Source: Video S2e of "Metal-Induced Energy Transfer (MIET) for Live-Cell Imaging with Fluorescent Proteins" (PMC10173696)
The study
The authors test MIET with fluorescent proteins in living cells. Near a thin gold film, fluorescence lifetime depends on distance from the surface, so a lifetime image can be converted into a map of height above the substrate.

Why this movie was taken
It accompanies Video S2, a height movie of live Dictyostelium discoideum cells in the developed stage (starved 5 or 6 h, the paper gives both, and pulsed with 50 nM cAMP every 6 min). The receptor cAR1 in the cell membrane carries GFP. Cells sit in phosphate buffer on silica-covered, gold-coated glass at room temperature. Single panel: colour gives the error of the height value in each pixel (yellow low, blue high, bar to above 70 nm); by the paper's general method, brightness follows GFP intensity. Confocal lifetime images were recorded at 20 Hz and analysed with 4-frame binning (5 Hz). No clock or scale bar is printed.

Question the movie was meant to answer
How large is the height error across the cells and over time, and how do the cells' shape and membrane behave meanwhile?

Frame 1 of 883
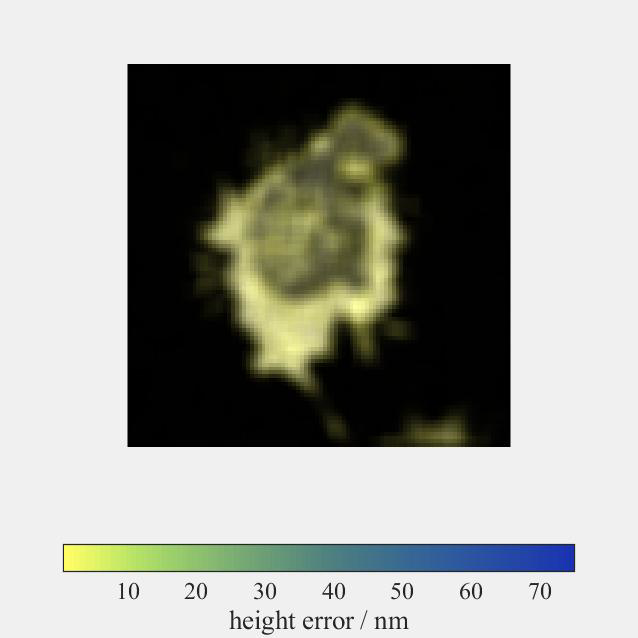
This is a starved *Dictyostelium* cell, developed far enough to sense cAMP. Its receptor, cAR1-GFP, labels the plasma membrane and in other work covers the cell surface uniformly (PMC3770602), so the signal here mainly shows where membrane lies. Such cells crawl by pushing out actin-driven protrusions and pulling in the rear with myosin II, while the basal membrane makes and breaks contact with the substrate. Gold quenches nearby GFP, shortening its lifetime and dimming it; the movie asks how precisely that lifetime reports membrane height as the cell moves.

The cell is already spread and irregular. Its dim, mottled central footprint fits basal membrane held close to the gold, while the brighter rim probably holds membrane a little farther from it, or more membrane per pixel where the sides curve up. The companion height movie agrees but keeps the range small: about 23 nm in the dimmest patches and 29 nm in the bright rim. A small lobe extends from one end; the opposite end is broad and bright, with a thin strand resembling a retraction fibre. That suggests front and rear, but one frame cannot establish direction. Short spikes project from the margin, and part of another cell may lie nearby.

Height error sits at the very bottom of the scale, about 2 nm or less, in rim and footprint alike. The bright membrane looks paler, but pale is not on the error scale, so it does not mark a larger error.

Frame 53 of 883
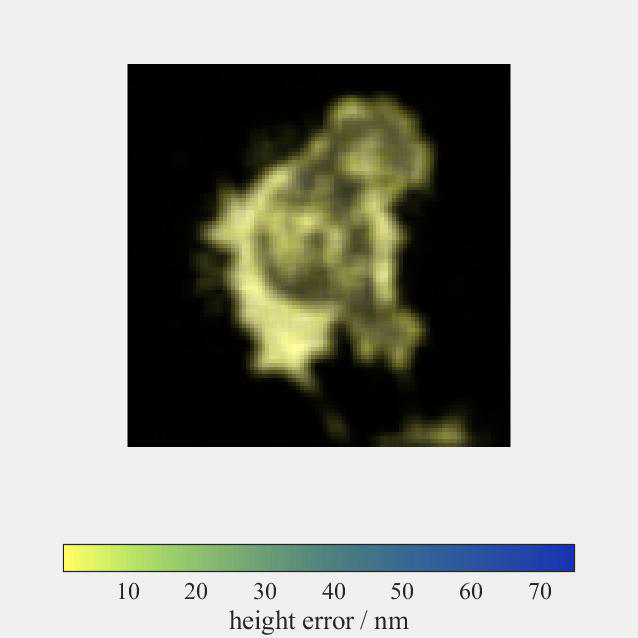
The cell is now extending two protrusions at once while the rest of its margin stays in place. The small lobe at one end widens steadily into a broad, rounded pseudopod. Beside the broad, bright end, spikes give way to a second lobe: the bright rim there opens early in the interval, and dim membrane continuous with the footprint spreads through the gap. Branched actin polymerisation probably drives both. Both lobes are dim inside with a brighter edge, as expected if their undersides spread close to the quenching gold, though this error map cannot give their height.

The broad end and thin strand barely move, so they are probably still anchored. A second protrusion next to the supposed rear weakens the simple front–rear reading. The central footprint becomes patchier, with brighter spots; local lifting of basal membrane or labelled vesicles nearby could explain this.

Height error stays near the low end, even in the new lobes.

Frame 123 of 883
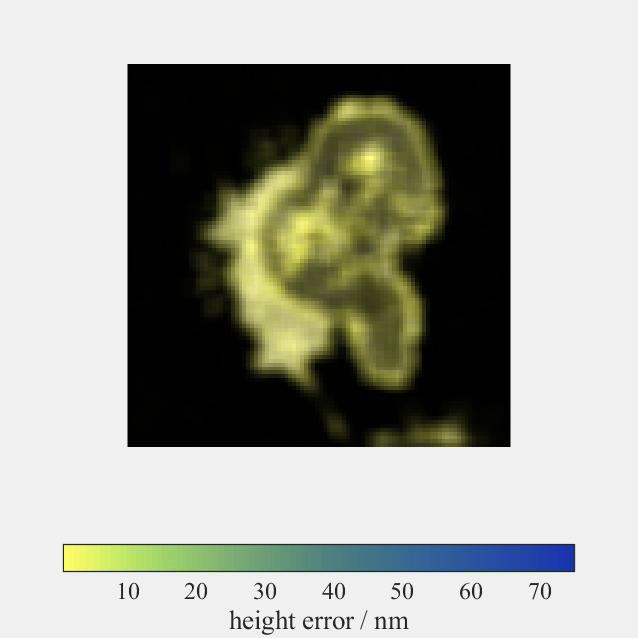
The cell is spreading its underside outward along the flank carrying both pseudopods, while the broad, spiky crescent opposite stays in place. The second lobe smooths from a jagged tip into a long, blunt finger. The first pseudopod broadens sideways: a small spike at its base appears early and is later absorbed into a rounded edge. Between them, the bright flank first intensifies, then breaks up and dims as the footprint joins the lobes. This fits raised or folded membrane being brought down toward the gold, probably as actin pushes the edge out.

Inside the first pseudopod, a diffuse bright patch condenses to a compact spot within a wide, dim zone, and another patch brightens in the main footprint. Membrane lifted a few nanometres between contact zones, or vesicles close above, would explain both; in the companion height movie such bright patches do lie higher than the dim zones around them.

The crescent's fixed outline and sharp inner border mean it could be an anchored rear or a separate, overlapping cell; my earlier assumption that it belongs to this cell is less secure. The companion movie puts it at about 27–28 nm, no higher than the central footprint at about 29 nm, so it is probably membrane lying flat near the gold rather than a raised edge. Height error remains at the low end, despite the reshaping.

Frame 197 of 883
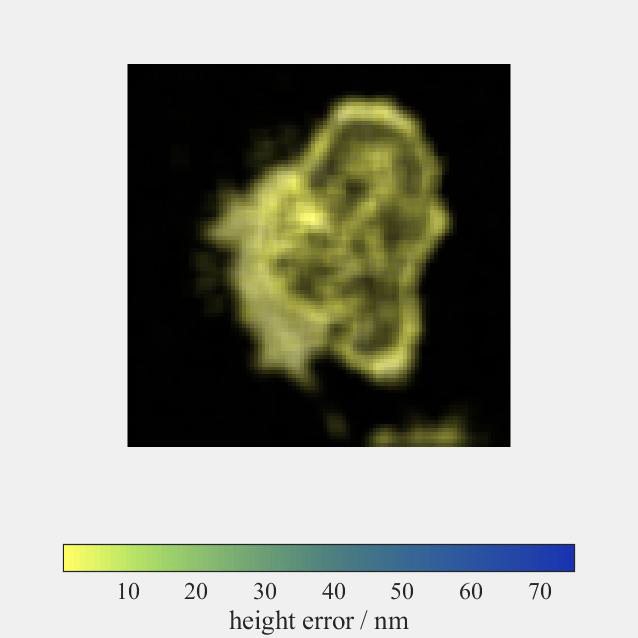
The cell has stopped lengthening its two lobes and is filling the spaces between them. The deep cleft on the flank closes early, as both sides of the notch move outward and meet in one nearly continuous edge with a small bump. The finger also widens toward the crescent, nearly closing the gap there. Its tip does not advance, and the rims at both lobe tips thicken and brighten while the outer outline holds. The companion height movie puts membrane near the finger tip about 3 nm higher by the end (about 26 to 29 nm), but the first pseudopod's rim unchanged near 29 nm. Slight lifting off the gold is therefore possible at the finger and unsupported at the first pseudopod.

The footprint changes from broad dim zones to a network of bright ridges and dark patches, while the compact spot in the first pseudopod spreads and fades. This would fit a few wide contacts breaking into many small ones, or vesicles moving above the membrane.

The crescent dims within a fixed outline, losing roughly a sixth of its brightness relative to the footprint, and its sharp inner border blurs, which favours neither reading of its identity. Bleaching spread evenly over the cell cannot explain a relative loss; focus drift, or bleaching of membrane that is poorly replenished, could. Height error stays low.

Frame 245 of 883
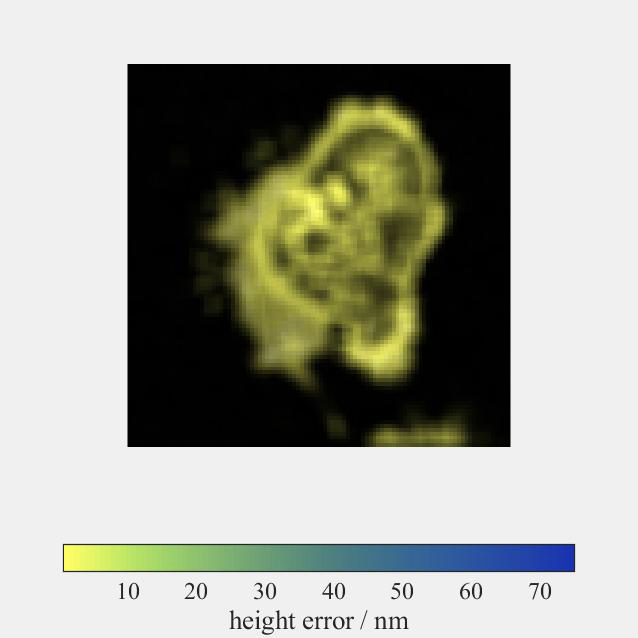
The cell has stalled rather than withdrawn: both lobes keep almost the same outer outline while the bright rims thicken inward, most clearly at the finger, whose dim interior shrinks. The companion height movie puts the finger's underside only about 2 nm higher by the end (about 27 to 29 nm), level with the rest of the footprint. Any lifting there is therefore slight, perhaps as actin pushing weakens and cortical tension pulls inward, and the lobe is not peeling away from the substrate. The first pseudopod's rim does not rise, so newly folded membrane may explain its thickening.

Across the footprint, the dim zones shrink to scattered small patches, but the one behind the flank bump persists, as a steadier close contact would. At the base of the first pseudopod, a compact spot appears, fades and reappears, suggesting a vesicle or small membrane lift moving in and out of view.

The crescent's inner border sharpens again into a continuous arc, so the earlier blurring was temporary; its identity remains open. Its membrane reads about 26 nm, lower than the footprint, which argues against a raised edge. Error stays at the bottom of the scale everywhere, including the paler outer crescent.

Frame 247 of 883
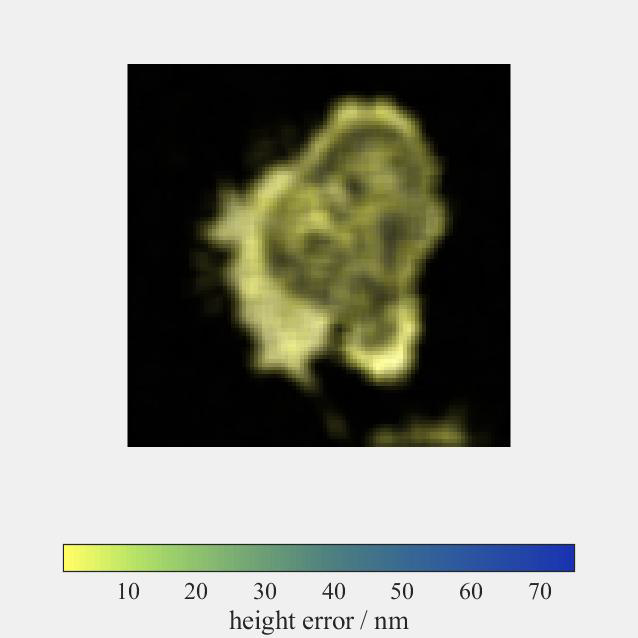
The cell's shape holds, but the balance of signal across its membrane changes abruptly over about 0.4 s at the stated frame rate. The crescent brightens by about 40% and becomes more uniform while the footprint and the flank rim dim, with both lobes, the spikes and the outer outline nearly in place. Remodelling of the whole cell without any edge moving is unlikely this fast. A refocus or a gap in recording is more likely. In the companion height movie the footprint's apparent height drops from about 30 to 27 nm in the same step, while the crescent stays near 26 nm. Focus that had drifted upward, collecting light from membrane farther from the gold, and then returned to the substrate would explain both, and would make the crescent a flat sheet near the gold.

This weakens my earlier reading: the crescent's dimming, the footprint's bright network and the finger's slight rise may partly reflect focus drift. The finger keeps its thick, bright rim, and the dim patch behind the flank bump survives, so both look like real membrane features. The compact spot at the pseudopod base is gone, by movement or loss of focus.

Error stays at the low end, with no visible rise in the dimmer footprint.

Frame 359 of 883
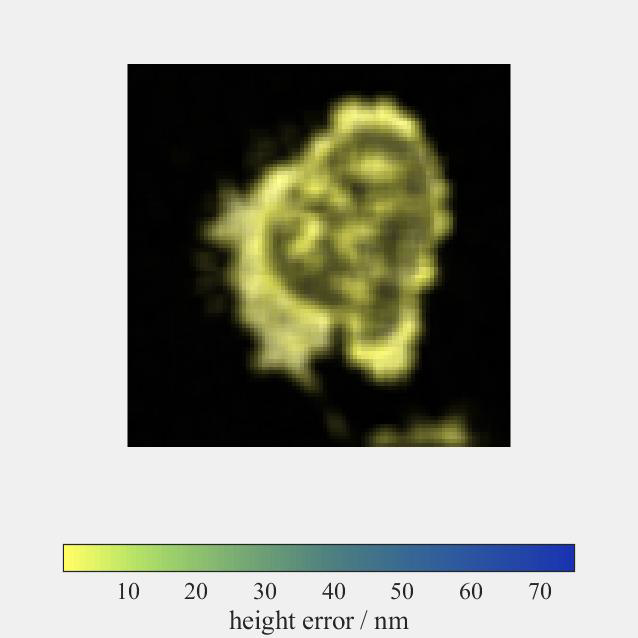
The cell holds its ground while rearranging the membrane of its underside. Over roughly 22 s at the stated frame rate, both lobe tips and the crescent stay in place, but the footprint breaks into brighter spots and curved ridges between dim patches. Its gradual brightening as the outer crescent fades reverses the earlier jump, so focus drifting away from the substrate again may contribute. However, the spots and ridges change position independently, which focus cannot easily explain; local membrane lifting or vesicle movement probably can.

Inside the first pseudopod, a diffuse patch steadily brightens into an elongated one ringed by dim membrane, as expected if the centre lifts while its surroundings stay close to the gold; the companion height movie shows the patch a few nanometres above its ring. The tip's rim also thickens again, but its apparent height stays near 26–28 nm, so folding explains this at least as well as peeling.

The flank stays mostly quiet until the last second or so, when a small, bright bulge fills part of the concavity above the finger: a new actin-driven protrusion or a bleb. Error remains at the low end despite this activity.

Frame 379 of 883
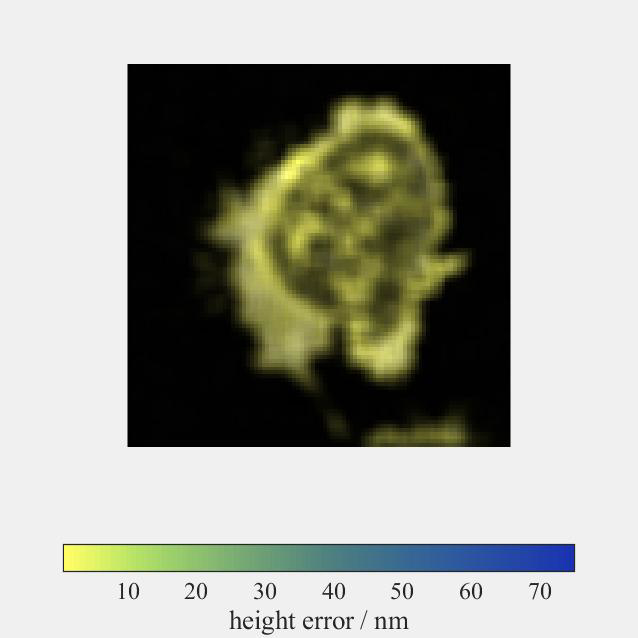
The cell is pushing a thin, filopodium-like spike out of the flank bulge, while the rest of its outline stays almost still. The bulge persists but dims over the first 2 s. A narrow tip then emerges from its side nearer the first pseudopod and lengthens steadily for the last 1–2 s. The flank does not pull back, so this is outward growth rather than a retraction fibre left behind. In other *Dictyostelium* work, such spikes contain bundled actin filaments that grow at the tip; that is probably the driver here. A narrow, elongating shape makes the bleb reading of the earlier bulge less likely, though a bleb could still have preceded the spike.

In the footprint, the patch inside the first pseudopod becomes more compact and the elongated spot near the crescent spreads, continuing the local membrane or vesicle movement. The dim patch behind the spike persists, so close contact there may support it. Error remains low, including in the thin spike.

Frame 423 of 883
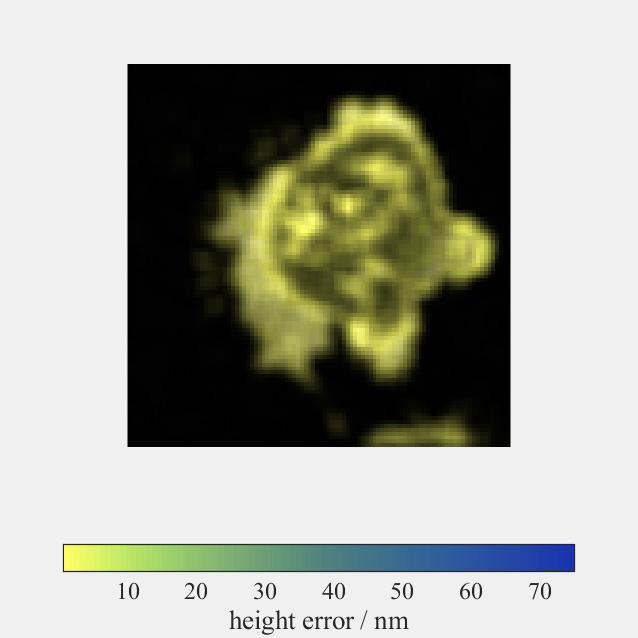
The cell turns the thin spike into a third pseudopod. Over about 9 s at the stated frame rate, the spike first thickens from its base into a wedge, then blunts and swells into a rounded lobe during the last 3 s or so. Branched actin probably takes over from the bundled filaments I proposed, so the spike was a short-lived stage rather than a stable filopodium. Pressure-driven bleb-like swelling could contribute to the final rounding. The dim footprint extends into the lobe's base while its front keeps a bright rim, as if basal membrane settles behind a tip still raised above the gold.

The finger narrows slightly as its side facing the crescent pulls in and a bright spot forms there, perhaps folded or lifting membrane. That would suit a shift of protrusive activity to the new lobe, though the first pseudopod barely changes. The thin strand fades to a remnant, so it may have thinned, broken or lifted out of focus. Error remains low even in the fast-growing lobe.

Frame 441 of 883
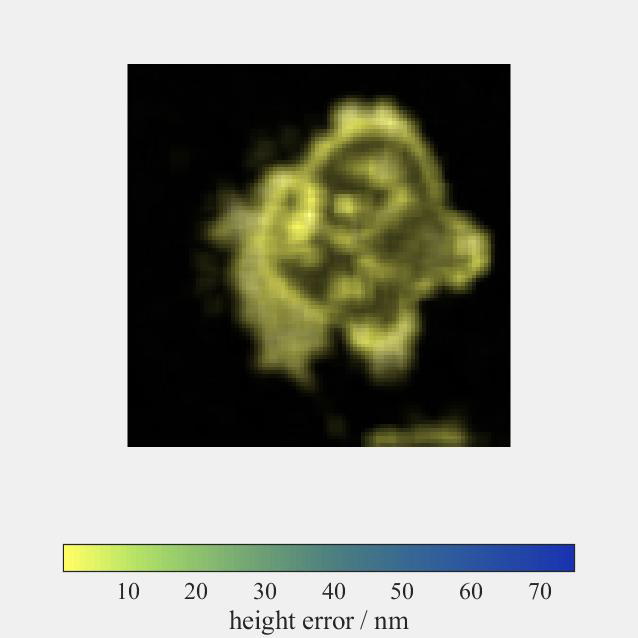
The cell is consolidating its third pseudopod rather than extending it. Over about 3.6 s at the stated frame rate, the tip stays put or slips back slightly while the lobe's neck broadens and the dim footprint moves into its base, leaving a thinner bright cap at the front. In the companion height movie the lobe's interior sinks from about 27 to 25 nm while its tip reads about 28 nm. This supports the earlier idea that basal membrane settles toward the gold behind a raised tip, probably as actin fills and widens the lobe.

The finger does the opposite: its dim interior shrinks back toward the cell body, a bright band forms there and the outermost tip fades, with little change in outline. The tip's apparent height falls from about 27 to 24 nm since before the third pseudopod swelled, so its underside is not peeling off the substrate. The tip emptying of cell body, leaving thin membrane near the gold, would fit better, although focus also changes its brightness.

Beside the upper end of the crescent, the bright patch stretches into a ridge that joins the inner border, gradually enclosing a small dim pocket. A membrane fold, a large vesicle or a small contact ringed by lifted membrane could each produce this loop. The first pseudopod's elongated patch fades, but the compact spot beside it persists. Error stays low throughout.

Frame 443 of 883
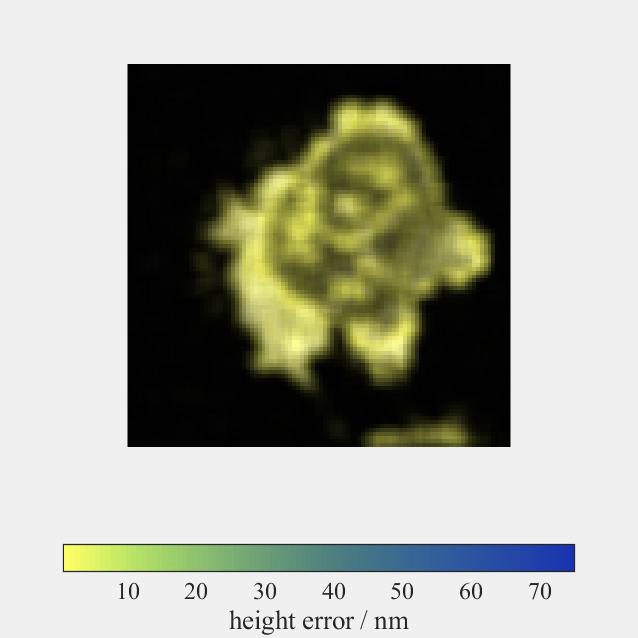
The cell keeps its shape while its signal shifts toward the crescent and finger tip, repeating the abrupt change at frame 247. Within about 0.4 s at the stated frame rate, the crescent brightens by more than half and the finger tip by nearly as much, while the central footprint changes little and its ridges soften. The cell could hardly remodel so many regions this fast without moving an edge, so another focus correction or recording gap is likelier. The footprint's apparent height in the companion movie again drops, from about 28 to 26 nm, while the crescent stays near 25 nm. That repeats the pattern of focus returning to the substrate, and supports focus drift as a main cause of the crescent's slow fading in between. It also suggests that crescent and finger tip are both thin membrane lying close to the gold.

The compact spot and central dim patches keep their positions at lower contrast, so they are probably real structures. The ridge's small pocket becomes less distinct, leaving its origin open. The part of the thin strand nearest the crescent becomes traceable again, so its earlier fading was partly loss of focus; the bead farther out stays faint, so it may have thinned or bleached. Error stays low in every region.

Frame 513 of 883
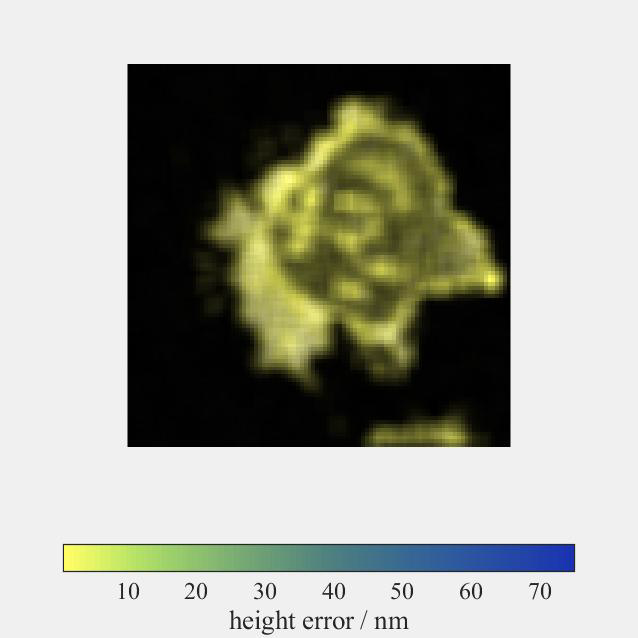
The cell is concentrating its protrusive activity in the third pseudopod while its two older lobes weaken. Over about 14 s at the stated frame rate, this pseudopod loses its narrow neck and fans into a wedge, probably through branched actin growth along its sides. In the last 3 s or so, the corner nearer the finger sharpens into a spike with a bright tip, perhaps a new filopodium. The companion height movie reads about 29 nm there and 23 nm in the wedge behind it, so the tip is probably raised while the wedge's underside already lies close to the gold.

The first pseudopod narrows early to a small knob, losing the side that faces the third pseudopod. The finger's bright tip hollows and dims while a bright band forms nearer the cell body. Emptying and withdrawal of the tip would explain this, but so would settling onto the gold, and its low apparent height (about 23 nm) does not separate them.

Spots and ridges keep rearranging across the footprint, while the crescent stays in place. Error remains at the bottom of the scale, including in the paler crescent and wedge interior. Those are also no higher than the rest of the cell, so neither is a less precise, raised region.

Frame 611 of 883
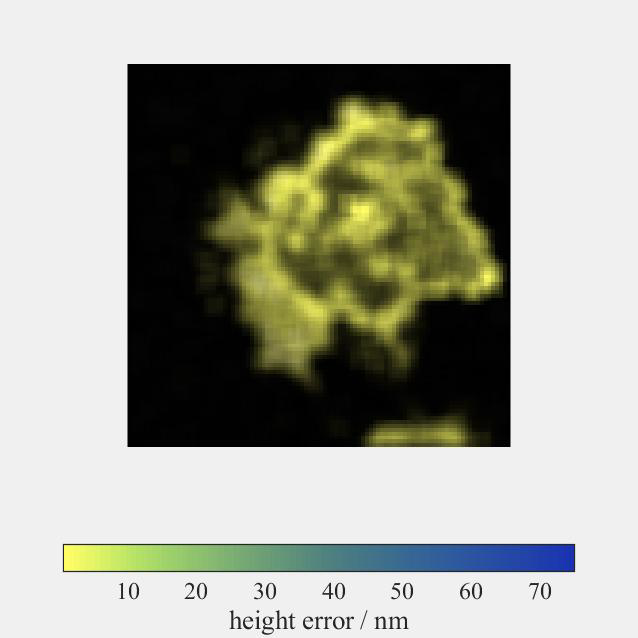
The cell is broadening its active flank instead of lengthening the third pseudopod. Over about 20 s at the stated frame rate, the wedge's spike blunts and then regains a bright corner without advancing. The wedge's interior blends into the footprint, but the companion height movie holds it near 22–24 nm throughout, so its underside had already settled and simply stays close to the gold. The concave margin between the wedge and the first pseudopod pushes outward: a small bump forms first, the edge then straightens, and in the last few seconds a new lobe with a bright tip appears beside the first pseudopod. Branched actin probably drives this lateral spreading.

At the finger, a rounded bright rim persists across the base while the outer remnant fades. This favours emptying and withdrawal of the tip, with the cell edge re-forming behind it.

Mid-footprint, diffuse patches give way to a bright, compact spot, perhaps a vesicle or locally lifted membrane. The crescent's gradual dimming may again be focus drift. Error stays low, including in the new lobe.

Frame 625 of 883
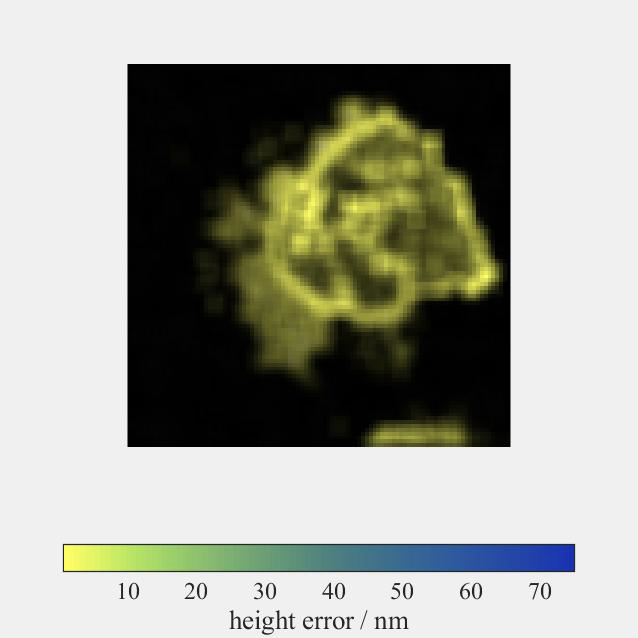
The cell is reorganising its underside while its outer edges hold. Over about 2.8 s at the stated frame rate, an isolated bright spot near the third pseudopod's base stretches into a ridge, then hooks around to join the rim at the finger's base. It nearly encloses an enlarging dim pocket, as if a close contact were spreading while a fold of lifted membrane borders it, though a vesicle flattened above could look similar. The finger's base meanwhile rounds into a smooth arc, supporting the idea that the edge re-forms behind its fading remnant.

The compact mid-footprint spot breaks into a looser, ring-like group, so it was not a stable structure. Dim footprint spreads into the first pseudopod behind a curved rim, probably as basal membrane settles there. The newest lobe loses its bright tip without extending further.

In the last 0.4 s the crescent loses about a quarter of its brightness and the inner rim sharpens, the reverse of the earlier jumps. The footprint's apparent height in the companion movie also creeps up, from about 28 to 29 nm. Focus slipping upward, off flat membrane near the gold and onto the cell body's side walls, probably contributes, so part of the sharper rim is optical. Error remains low.

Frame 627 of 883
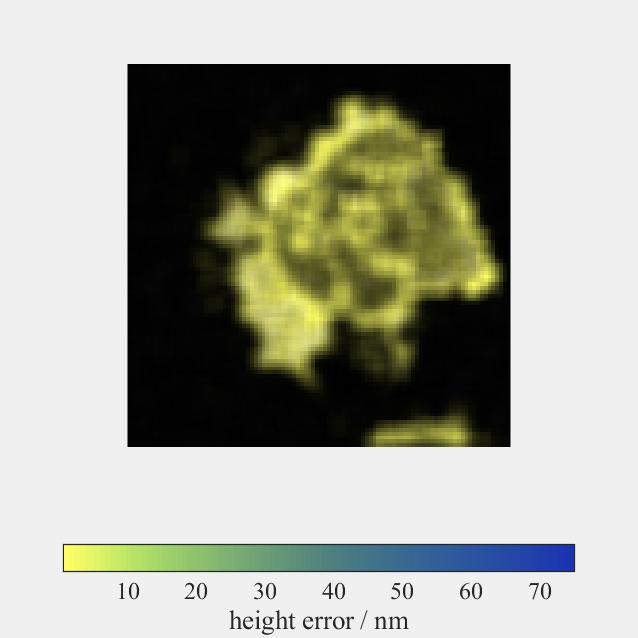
The cell keeps its outline while flat membrane around the cell body gains signal, the third such jump after those at frames 247 and 443. Within about 0.4 s the crescent and the finger's remnant both nearly double in brightness, and the crescent's spiky neighbour, the patch at its upper end and the first pseudopod's tip also brighten, while the sharp rim around the footprint dims. No edge advances to explain this, and the roughly regular spacing of the jumps favours refocusing or a restart of the recording. The crescent therefore did not detach as it faded, and part of the remnant's fading was focus loss rather than withdrawal.

The companion height movie drops the footprint's apparent height from about 29 to 25 nm in the same step, while the crescent stays near 22–24 nm. Focus returning to the substrate fits this, and the matching response of crescent and remnant suggests that both are thin membrane lying close to the gold.

The mid-footprint ring and the hooked ridge with its dim pocket survive at lower contrast, so they are probably real membrane structures.

Error stays at the bottom of the scale. The crescent turns paler as it brightens, which is not a rise in error and not a sign of greater height.

